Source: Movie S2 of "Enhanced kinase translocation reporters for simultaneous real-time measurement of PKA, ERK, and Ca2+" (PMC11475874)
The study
The authors build kinase translocation reporters, fluorescent proteins fused to a kinase sensor domain with nuclear import and export signals. By design, phosphorylation by the kinase weakens import, so the cytoplasm/nucleus ratio of fluorescence is used as a readout of kinase activity in living cells.

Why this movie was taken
It is part of the test of an ERK reporter's kinetics and specificity. HEK293 cells stably express eERK-KTR1.2/emiRFP670 (shown here in orange, single panel) and an ER-localised blue marker that is apparently not displayed. EGF (10 nM), which activates the ERK pathway, is added at 3 min, and the ERK inhibitor VX11e (5 µM) at 23 min. Widefield, 20x objective, 37 °C, one image per minute; printed clock 00:00:00 to 00:59:00 (h:min:s). No scale bar is visible in the first and last frames.

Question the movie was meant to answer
Does the distribution of the ERK reporter between nucleus and cytoplasm change during these treatments, and if so, when and in which direction?

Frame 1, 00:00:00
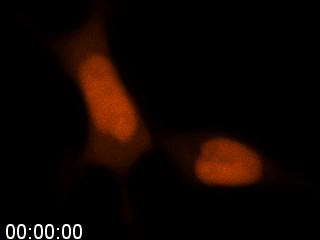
Two HEK293 cells are at rest before EGF, with little ERK activity by the sensor's own logic: eERK-KTR1.2/emiRFP670 is packed into each nucleus, while the cytoplasm and its thin extensions are only faintly labelled. Widefield imaging exaggerates the signal where a cell is thick, but the sharp step at the nuclear edge, including the notch at one end of the elongated nucleus, fits real nuclear accumulation.

The reporter shuttles continually through nuclear pores, so this apparently static pattern should be a balance in which import outpaces export. ERK phosphorylation is designed to weaken import, letting export shift the pool into the cytoplasm; phosphatases should reverse this once ERK quiets. From other work, EGF binds its receptor at the plasma membrane and signals through Ras, Raf and MEK to ERK, usually within minutes. EGF arrives at 3 min and VX11e, which blocks ERK itself, at 23 min. If the sensor follows ERK, nuclei should empty after EGF and refill after the inhibitor.

The two cells may differ in starting balance, since the elongated cell's cytoplasm looks brighter relative to its nucleus, although cell thickness could also explain that. Slightly dimmer patches inside the nuclei are probably nucleoli that partly exclude the reporter.

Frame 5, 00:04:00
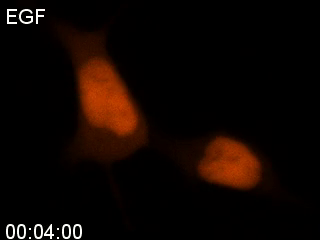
Before EGF, both cells hold their balance: for three minutes the reporter stays nuclear and cell shape hardly changes, so the resting state is stable. One minute after EGF, both cells have drawn in, but sensor distribution has not clearly shifted. The elongated cell's body and nucleus become shorter and broader and its lower margin rounds, while the neighbour's nucleus changes outline and tilt, all in a single one-minute step.

Handling during the addition is the likeliest cause, probably because fluid tugs on loosely attached HEK293 cells. Companion movies show a similar one-minute jolt at the same minute even when forskolin is added instead, so the step cannot be credited to EGF receptors remodelling actin, although a contribution is not excluded.

Both nuclei remain far brighter than their cytoplasm, and both are about 5–8% brighter than before while each cell's total signal is unchanged and the nuclei cover slightly less area. This fits cells that became thicker, not extra import. ERK may already be activating, but phosphorylated reporter would still need time to leave through the pores.

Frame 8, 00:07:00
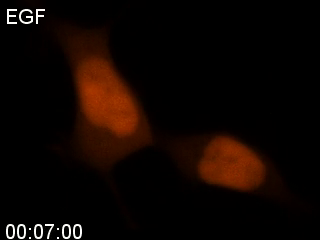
ERK activity is now rising in both cells, and the sensor balance has begun to tip from import toward export. eERK-KTR1.2 is still mostly nuclear at 5 min. Both nuclei dim at 6 min, but they also widen again then, so part of that is relaxation from the earlier thickening. By 7 min the cytoplasm is brightening too, more clearly in the neighbour, and the share of signal inside each nucleus has fallen. These opposite changes fit reporter moving out through the pores, and bleaching alone would not brighten the cytoplasm. The lag of 3–4 min after EGF probably combines the Ras–Raf–MEK–ERK relay with the time needed for phosphorylated reporter, no longer efficiently re-imported, to leave.

The elongated cell also spreads again: its lower margin extends and its sides draw into tapered corners. This is probably recovery from the jolt of the addition, though EGF-driven spreading may already be joining in. Flattening could dim the nucleus somewhat, but it would not lower the nuclear share of the signal. Export is only partial, since both nuclei remain clearly brighter than the cytoplasm.

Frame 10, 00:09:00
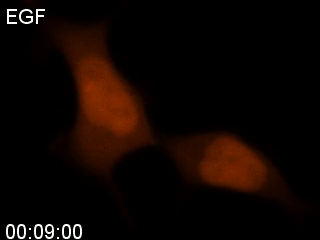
Export continues to outpace import in both cells, so ERK is probably still active six minutes after EGF and reporter keeps draining from the nuclei. Both nuclei dim further at 8 and 9 min while the cytoplasm and its tapered ends brighten, including the neighbour's cytoplasm, which was barely labelled before. Because both cell outlines now hold nearly still, flattening becomes a weak explanation for the dimming, and translocation a stronger one.

The loss is gradual, as expected if ERK switches on faster than the nuclear pool can empty: each reporter molecule must be phosphorylated, exported through a pore and then kept from efficient re-import. The movie cannot tell whether ERK itself is still rising or has already plateaued.

The elongated cell is closer to an even distribution, its nuclear edge and notch blending into the cytoplasm, while the neighbour's nucleus still stands out. That may reflect its apparently more cytoplasmic starting balance rather than stronger ERK signalling; thicker cytoplasm around the nucleus would also soften the edge.

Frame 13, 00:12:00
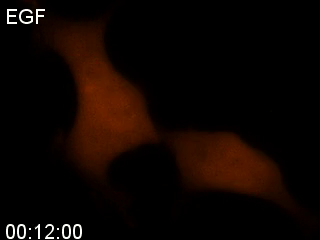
Both cells have now lost most of their nuclear accumulation nine minutes after EGF, so the ERK response is strong enough to bring the reporter toward an even distribution. The nuclei dim and the cytoplasm brightens in every minute from 9 to 12 min. The elongated cell's notched nuclear edge all but disappears, and the neighbour, whose nucleus still stood out at 10 min, nearly catches up by 12 min. This supports a difference in starting balance or timing over weak ERK signalling in the neighbour.

Both nuclei remain roughly 1.4–1.5 times as bright as nearby cytoplasm. A nucleus usually sits in the thickest part of a cell, so the true concentrations may be closer than that. Export with weakened re-import would produce this.

Both cells are also spreading. The elongated cell's flank bulges outward, and from 11–12 min a faint sheet fans out below its lower margin, where only a thin thread ran before. EGF-driven actin remodelling is possible. Brighter cytoplasm makes thin margins easier to see, but cannot by itself turn a thread into a sheet.

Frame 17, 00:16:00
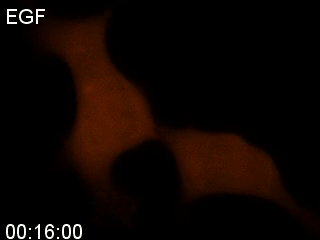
ERK activity probably stays high in both cells 13 minutes after EGF, because reporter keeps leaving the nuclei and the two compartments are now almost equally bright. Both nuclei lose a further fifth to a quarter of their brightness from 12 to 16 min, and still about a tenth in the last two minutes. The neighbour's nucleus can hardly be told from its cytoplasm, and in the elongated cell a faint dim patch appears where part of the nucleus had been bright. Because the nucleus usually lies under a thick part of the cell, the cytoplasm may already hold the higher concentration.

The slowing shift fits a shrinking nuclear pool and need not mean that ERK is weakening. No nuclear refilling is visible, giving no sign that phosphatases have begun to win.

The neighbour's cytoplasm still brightens as its nucleus dims. The elongated cell's does not, probably because that cell is spreading: the sheet at its lower margin widens into a broad process by 15–16 min, so exported reporter fills a larger, thinner cytoplasm. Bleaching is a small part, since each cell's total signal falls only a few percent.

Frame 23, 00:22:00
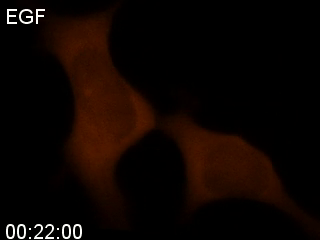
Both cells have now crossed over to net exclusion of the reporter from the nucleus, so ERK activity is evidently sustained 19 minutes after EGF, with export having exceeded the weakened import. The neighbour's nucleus emerges as a dim oval from 17–18 min, and the elongated cell's nuclear edge sharpens against a brighter crescent of cytoplasm facing its neighbour. Both nuclei keep dimming slowly to about 21–22 min, when the loss levels off.

Bleaching would dim both compartments and cannot create this reversal. Thinning over the nucleus could add to it, but would have to occur in both cells together. The nuclei are not empty, although cytoplasm above and below them also contributes light in widefield.

Both cells are still remodelling their edges. The elongated cell's lower process fills out, the margins around the cell contact are drawn into tighter points by 21–22 min, and from about 19–20 min the neighbour pushes out a faint lobe beside that contact, probably through actin. With no refilling before VX11e, a later reversal would be easier to attribute to ERK inhibition.

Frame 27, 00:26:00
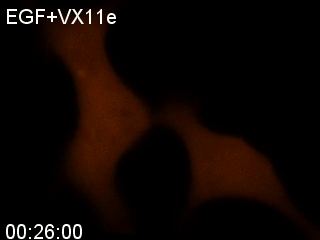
Both cells have begun to reverse the reporter's balance, with import again outpacing export within about two to three minutes of VX11e. The nuclei stay dim through 23 min and the elongated cell's cytoplasmic crescent is still distinct at 24 min, but both nuclei brighten at 25 min and their edges are almost lost by 26 min. VX11e competes with ATP in ERK's active site (PMC10972564), which stops new phosphorylation of the reporter; phosphatases, probably active all along, can then strip existing phosphates and restore import. EGF is still present, so upstream signalling may well continue.

A small dim patch in the elongated cell may be a nucleolus showing again as the surrounding nucleoplasm refills. Focus or thickness changes could also soften the edges; nuclei becoming brighter than the cytoplasm would settle this.

The elongated cell narrows and shifts in one step at 24 min, just after this addition, and the neighbour's lobe beside the contact becomes broader and plainer. Companion movies show a jolt at the same minute whichever drug is added, so handling is the likeliest cause and ERK inhibition need not be involved.

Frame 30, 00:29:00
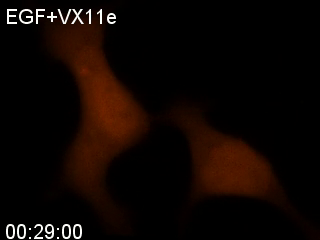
Import now clearly outpaces export in both cells six minutes after VX11e, and the reporter has passed from near-even distribution to renewed nuclear accumulation. The elongated cell's nucleus begins to stand out at 27 min and the neighbour's by about 28 min. By 29 min both are plainly brighter than their cytoplasm, while the tapered ends dim. This meets the test I set at 26 min: fading edges alone could have been a focus effect, but opposite changes in the two compartments of both cells indicate translocation. The elongated cell narrows slightly, so thickening may add some nuclear brightness.

The crossover itself was quick, partly because nuclear exclusion had been shallow and little transport was needed to reverse it. Its speed therefore does not show that import runs faster than export did: both nuclei are gaining brightness no faster than they lost it after EGF. Phosphatases are probably removing phosphates steadily once ERK is blocked, and restored Ran-driven import can then act on a large cytoplasmic pool. A small dim patch persists inside the elongated cell's brightening nucleus, supporting the nucleolus interpretation.

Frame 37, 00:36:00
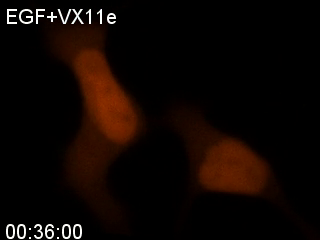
Import keeps outpacing export in both cells, so ERK's hold on the reporter has been lifted and stays lifted 13 minutes after VX11e. Both nuclei brighten and their edges sharpen mainly from 29 to 34 min, then change more slowly, while the cytoplasm keeps dimming, including the elongated cell's broad lower body, whose outline barely changes. That makes thickening over the nucleus a weak explanation. The slowing probably reflects a shrinking cytoplasmic pool as import and export approach a new balance.

Two dim patches in the elongated cell's nucleus, and fainter ones in the neighbour's, stand out as nucleoplasm refills, as expected of nucleoli that partly exclude the reporter.

Refilling has now lasted more than ten minutes, comparable to the exit. EGF receptor desensitisation could contribute, but onset soon after VX11e favours direct inhibition. A companion movie, apparently of the same sensor, supports this: when forskolin instead of VX11e followed EGF at the same time, nuclear brightness rose only slightly over the next ten minutes and the two compartments merely became even.

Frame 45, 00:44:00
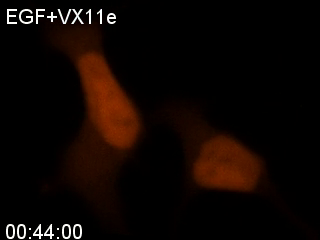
Both cells keep the reporter under import control 21 minutes after VX11e, and only a slow tail of refilling remains. The nuclei brighten slightly from 36 to about 42 min and then level, with crisp edges and nucleolus-like dim patches still visible, while the cytoplasm fades a little more. ERK inhibition therefore holds with no sign of escape, although EGF was never reported washed out. The remaining drift probably reflects the last phosphorylated reporter being dephosphorylated and imported from a small cytoplasmic pool.

The elongated cell is also reshaping: its lower body broadens gradually on both flanks, most clearly at 43–44 min. Spreading thins cytoplasm, so some of the dimming there need not be import. A faint point at its outer side shows too briefly to call a protrusion.

The nuclei have begun to move as well. The neighbour's slides steadily toward the elongated cell from about 36 min, and the elongated cell's moves toward its lower body from about 40 min, so their centres are already about 8% closer. These movements continue under VX11e, so they probably do not require much ERK activity; cytoskeletal forces could drive them.

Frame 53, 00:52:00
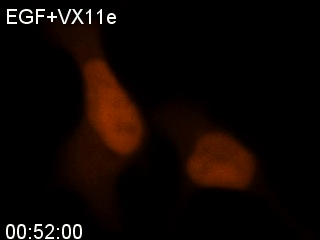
Both cells have reached a steady, import-dominated balance, with no sign of ERK activity returning 29 minutes after VX11e. Neither nucleus brightens from 44 to 52 min and the cytoplasm stays faint, so the slow tail of refilling has essentially ended. The reporter probably still shuttles, with import and export now equal at a high nuclear level. The share of signal inside each nucleus is nearly back to its value before EGF, about 64% against 67% in the elongated cell and 73% against 78% in the neighbour. That share allows for bleaching, but spreading and widefield light keep the small shortfall uncertain.

The nuclei keep moving: the elongated cell's slides further toward its lower body while the neighbour's shifts toward that cell, bringing their centres about a tenth closer. Their opposite directions rule out simple stage drift. Cytoskeletal forces on the nuclei, or slow movement of the whole cells, could drive this with ERK blocked. The nucleolus-like patch travels with the elongated nucleus, supporting its identity as an internal structure.

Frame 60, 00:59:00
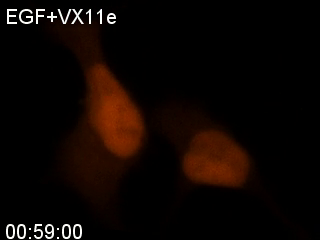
Both cells hold the reporter in the nucleus to the end, 36 minutes after VX11e, so ERK probably stays blocked. From 52 to 59 min the nuclei stay far brighter than the faint cytoplasm, with no renewed exit, so import and export remain balanced.

The nuclei are still being reshaped and moved, probably by cytoskeletal forces. The elongated nucleus draws in slightly from its tapered end, which grows narrower and dimmer than the rounded part, while the neighbour's nucleus edges further toward that cell, as does the lobe beside the contact. The uneven brightness within each nucleus more likely reflects thickness than local ERK activity.

Overall, the reporter left both nuclei from about 6–7 min, became nuclear-excluded by 17–18 min, and began returning about two minutes after VX11e. This supports reversible, ERK-dependent translocation. Two cells without an EGF-only control cannot exclude some natural decline in signalling. A companion movie given forskolin after EGF refilled much more slowly, which favours the inhibitor as the main cause here, although forskolin may have its own effects.

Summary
EERK-KTR1.2 shuttles through nuclear pores, so its position reflects the balance between import and export. By design, phosphorylation by ERK weakens import, and phosphatases should restore it. Both HEK293 cells began with the reporter concentrated in the nucleus, and this was stable until EGF at 3 min. EGF is known to activate ERK through Ras, Raf and MEK. The nuclei began losing reporter at about 6–7 min while the cytoplasm brightened. Half the nuclear brightness change was complete about 7 min after EGF, the two compartments were nearly even by 16 min, and from 17–18 min the nuclei were dimmer than the cytoplasm, levelling off by 21–22 min. After VX11e at 23 min, the nuclei brightened from about 25 min, and nuclear accumulation returned by 27–29 min. Half the return was complete about 5–6 min after VX11e; refilling was strong until about 34 min, slow to about 42 min, then held to 59 min. Nuclear share ended close to its starting value. Exit and refilling each took more than ten minutes, probably reflecting transport and phosphate turnover as well as ERK activity; in HeLa cells an earlier ERK-KTR also responded more slowly than FRET sensors in both directions (PMC12706509).

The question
Yes, the distribution changes, in opposite directions after the two additions. After EGF, reporter moves from nucleus to cytoplasm: nuclei are bright at 0 min, partly drained at 9 min and dimmer than the cytoplasm at 22 min. After VX11e it returns, with clear nuclear accumulation at 29 and 36 min, kept to 59 min. Opposite changes in the two compartments, seen in both cells, cannot be explained by bleaching, which removes less than a fifth of the signal overall. The movie answers direction and approximate timing clearly. It answers ERK specificity only partly: two cells, no EGF-only or vehicle control, and widefield light from above and below the nucleus limit the conclusion. Companion movies help, if they show the same sensor, as they appear to. Forskolin alone left it nuclear for 20 min. Forskolin after EGF gave a much slower, smaller return. In another series, however, it partly re-entered nuclei under H89 before VX11e, so some decline without an ERK inhibitor remains possible.

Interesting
First, nuclear exclusion develops and holds for 20 min after EGF without visible adaptation. ERK signalling may be sustained, but slow shuttling could hide a decline; moderate confidence. Continue EGF alone and add VX11e at different times. Measure phospho-ERK in parallel for EGF alone, but not as a readout of block: VX11e slows removal of ERK's own activating phosphates by the phosphatase DUSP6 (PMC10972564).

Second, both cells spread after EGF, covering roughly 35–45% more area by 23 min, with a broad process growing from the elongated cell's lower margin and a lobe beside the cell contact. Brighter cytoplasm explains only part, since both cells stay larger than at the start when the cytoplasm is faint again. The neighbour shrinks back partly under VX11e, while the elongated cell narrows briefly and then broadens. EGF-driven spreading is likely but an ERK role is of low confidence. The abrupt steps at 4 and 24 min are separate, probably handling, as they recur in companion movies with other drugs. Use vehicle additions, gentle perfusion, and membrane and DNA markers.

Third, both nuclei move under VX11e, from about 36–40 min; their centres end nearly a quarter closer. I am confident of the movement but unsure of its cause. Actin, microtubule motors or whole-cell migration could drive it without much ERK activity. Track nuclei and membranes while inhibiting myosin II or dynein, with untreated cells for comparison.

